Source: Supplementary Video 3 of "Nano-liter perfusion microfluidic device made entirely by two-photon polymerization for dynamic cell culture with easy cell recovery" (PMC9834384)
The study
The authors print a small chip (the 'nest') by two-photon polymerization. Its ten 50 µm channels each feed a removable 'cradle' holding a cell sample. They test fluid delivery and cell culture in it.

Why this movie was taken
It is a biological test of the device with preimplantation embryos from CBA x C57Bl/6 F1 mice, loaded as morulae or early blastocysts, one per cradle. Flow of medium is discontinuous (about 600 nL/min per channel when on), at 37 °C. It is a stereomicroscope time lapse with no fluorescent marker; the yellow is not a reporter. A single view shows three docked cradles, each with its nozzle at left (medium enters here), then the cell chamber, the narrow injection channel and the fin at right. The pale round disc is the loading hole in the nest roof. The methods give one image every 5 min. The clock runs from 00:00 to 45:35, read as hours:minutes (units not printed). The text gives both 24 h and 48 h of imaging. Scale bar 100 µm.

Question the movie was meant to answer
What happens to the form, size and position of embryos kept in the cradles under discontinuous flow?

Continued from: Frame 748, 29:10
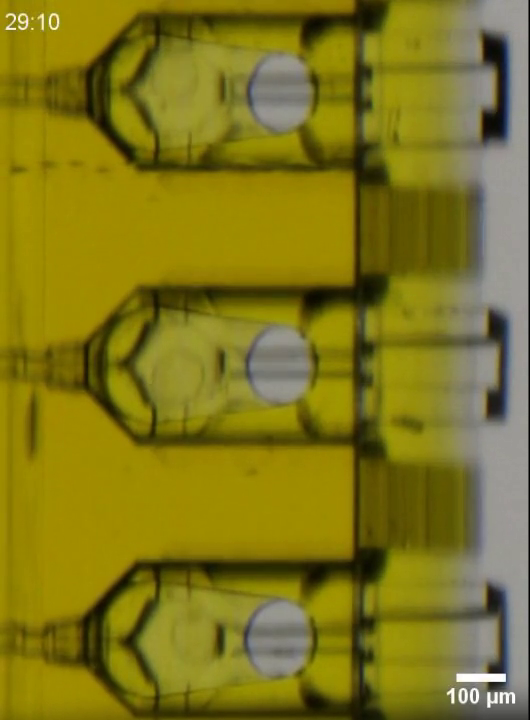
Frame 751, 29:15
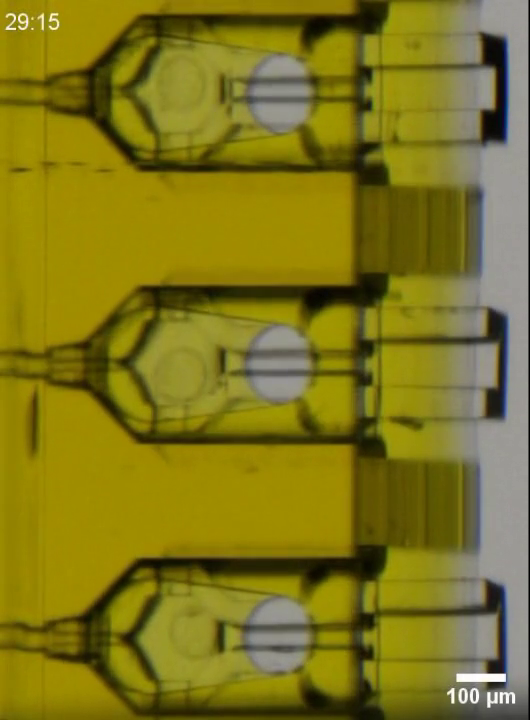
The embryos hold their state and the view of them improves. The focal plane jumps within this one five-minute step, sharpening the injection channels while softening the loading-hole rims, so the clearer outlines are not sudden growth. The middle and lower embryos keep their places, and the upper one may have moved back about 10–15 µm toward the injection channel, close to the measurement limit after such blur.

All three now look like expanded blastocysts: each is a round, pale-centred body about 113–123 µm across bounded by one broad rim. The upper embryo, hidden against the channel end for hours, has therefore grown from about 90 µm at 16:35 to about 113 µm here, seen free of the wall. That is what sustained trophectoderm pumping behind tight junctions would produce. No second ring separates an embryo from its zona, so the trophectoderm probably lies close against it. The lower embryo keeps its small dark patch on the rim, possibly part of the inner cell mass, with a polar body or debris as alternatives. No hatching or fragmentation is visible.

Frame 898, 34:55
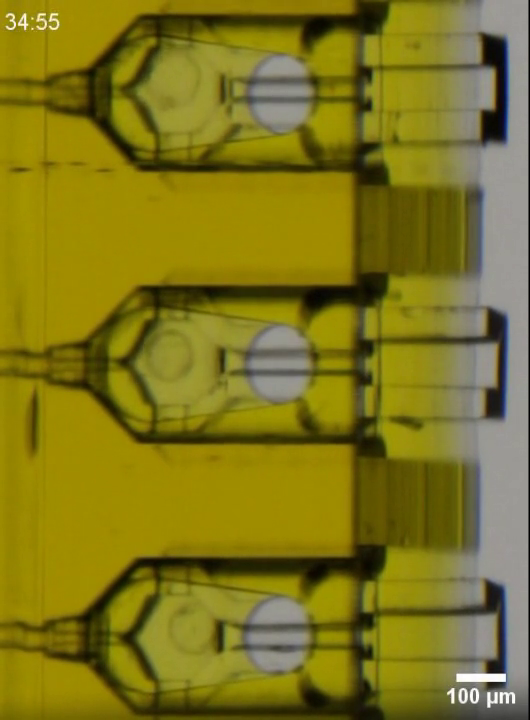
The middle embryo partly collapses between 33:30 and 33:35. Its outer diameter is steady near 118–120 µm for hours, then falls to about 103–106 µm in one five-minute step, a loss of roughly a third of its volume, and its pale interior darkens at once. Its centre barely moves, the cradle edges keep the same focus and the lower embryo does not shrink in that step, so this is the embryo and not the optics. In other mouse blastocysts, rupture of the trophectoderm lets blastocoel fluid leak out and causes just such sudden contractions (PMC5383253); the suddenness also shows that there was a pressurised cavity to lose. By 34:55 it has recovered only slightly, to about 108 µm. The zona is not resolved separately.

All three remain loose. The middle embryo creeps about 35 µm toward the nozzle and a side wall by about 31:00, then largely stays. The upper one returns toward the injection channel by 29:25 and swings back toward the nozzle between 33:05 and 33:10, while the lower one barely moves, again fitting local flow. The upper embryo reads about 118 µm, slightly larger than at 29:15. None hatches or fragments visibly.

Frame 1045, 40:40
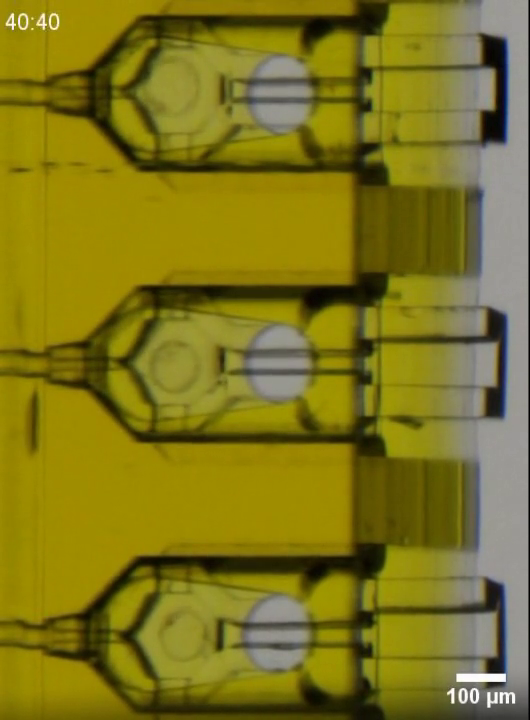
The middle embryo slowly regains fluid after its collapse. Its diameter recovers only slightly, from about 108 µm at 34:55 to about 108–113 µm at 39:45–40:40, but its interior clears again from about 39:45. Renewed trophectoderm pumping behind resealed junctions would do this. The softer focus around 37:50–38:50 hides the intermediate steps, and the embryo also moves away from the side wall as it clears, so part of the paling may be its position. The upper embryo, about 118–120 µm at first, reads about 123–125 µm by 39:20.

The lower embryo may be starting to open its zona. It reads about 113 µm early on and about 108–111 µm later, and from about 38:20–39:00 dense material and a small pale bulge appear on its channel-facing side, opposite the dark patch that probably marks inner-cell-mass cells. Trophectoderm pushing through a small gap would look like this; an extruded cell or debris from the channel end is also possible.

The embryos are still free. The upper one makes short trips toward the channel at about 39:00–39:20 and 40:10, the middle one creeps toward the chamber axis, and the lower one drifts about 25 µm toward the nozzle after 38:20. These moves are not simultaneous, which again favours local flow.

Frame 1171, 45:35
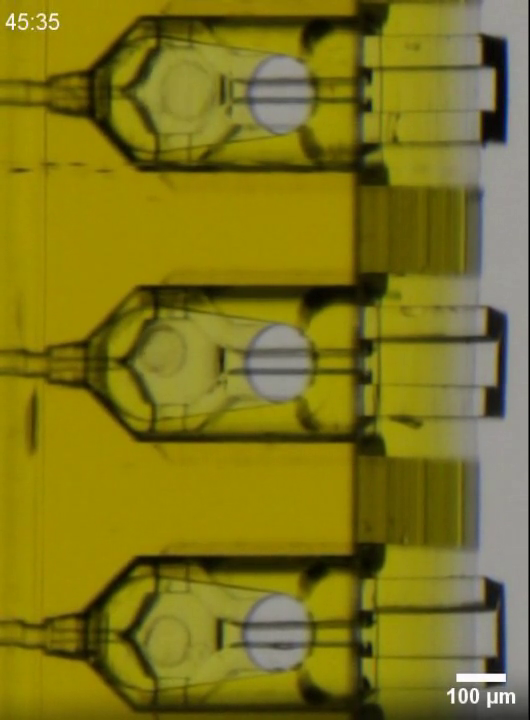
The embryos end the recording as rounded, intact blastocysts, still moved by the medium. The upper one is the most expanded, about 125 µm across with a pale interior and a thin rim. The lower one is about 107 µm, and the bulge on its channel side has become a separate feature: a thin strand links it toward the channel between about 41:20 and 42:50, and by 43:40–45:35 a pale vesicle roughly 25 µm wide sits just outside its outline. Blastocysts can begin hatching by extruding trophectoderm through a narrow zona gap, with fluid dividing between two chambers (PMC5383253), so early hatching is plausible; an extruded cell or debris would look similar.

The middle embryo is about 114–118 µm at 41:40–42:40, its fullest since the collapse. Between 42:30 and 43:00 its interior darkens again, and it ends at about 108–110 µm. A second partial contraction would do this, but it moves against the nozzle-side wall as it darkens, so shading may contribute.

The embryos still shift separately: the lower one about 35–40 µm toward the nozzle, the middle one about 40 µm toward the nozzle and a side wall, and the upper one in brief trips toward the channel at 43:20–43:45 and 45:30. Retention and a blastocyst form are supported; viability is not tested.

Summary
A preimplantation mouse embryo becomes a blastocyst when trophectoderm cells seal their junctions and pump ions inward. Water follows, opening a blastocoel beside the inner cell mass. Here three embryos do this while drifting freely in intermittent medium. At 00:00 each is a dense mass about 65–80 µm across beside the injection channel. A paler zone beside a darker crescent appears at about 09:00–10:35. The middle embryo then widens from about 79 µm (10:10) to 92 µm (16:35) and 102 µm (20:50) as its interior clears. By 29:15 all three are pale-centred bodies of about 113–123 µm, the form of expanded blastocysts. At 33:30–33:35 the middle one abruptly shrinks from about 119 to 104 µm and darkens, a partial collapse, then partly recovers by about 42:00. From about 38:20 the lower one grows a small bulge on its channel side, which is a vesicle about 25 µm wide by 45:35, possibly early hatching. The embryos rest until about 06:25, then move repeatedly: a shared trip at 06:35–06:45, paired trips at 10:40 and 22:25–23:15, a rest to about 26:55, and mostly separate shifts afterwards.

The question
The movie answers most of it. Form: dense masses become round, pale, thin-rimmed blastocysts. Size: outer diameter rises by roughly half, to about 113–126 µm at its largest; the upper embryo ends near 125 µm, and the middle and lower ones near 107–110 µm. Early sizes are less certain because the chamber wall hides part of each embryo, and the zona is not resolved separately. Position: all three remain in their chambers but are loose, moving between the injection-channel end and the nozzle. The companion recording with flow labelled (Supplementary Video 4) shows blastocysts at the channel end when flow is on and drifting nozzleward within seconds when it stops, which probably explains these moves. Without a pump record or off-chip controls, this movie cannot tie each move to a pulse, compare the pace with normal culture or confirm viability.

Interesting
First, the middle embryo loses about a third of its volume within five minutes at 33:30–33:35, with focus unchanged and no matching shrinkage of the lower embryo. I am confident that it collapses, and that a fluid-filled cavity leaked is the likely cause; a second contraction near 43:00 is uncertain. Faster, higher-magnification imaging with a junction marker and a medium dye would show where the trophectoderm leaks and how it refills.

Second, embryos sometimes move together (06:35, 10:40, 22:25, 23:05) and sometimes separately or oppositely (08:35–08:45, 28:25–29:05). In the companion recording the distance moved also differs between cradles under the same switch. Each embryo may therefore experience different shear and medium exchange; confidence is moderate. Tracer beads, a synchronized pump log and a no-flow control would test this.

Third, the lower embryo's vesicle could be trophectoderm herniating through a small zona gap, an extruded cell or debris; confidence is low. Zona labelling, nuclear staining and CDX2 would distinguish these, and time-matched dish controls would show whether hatching is late.

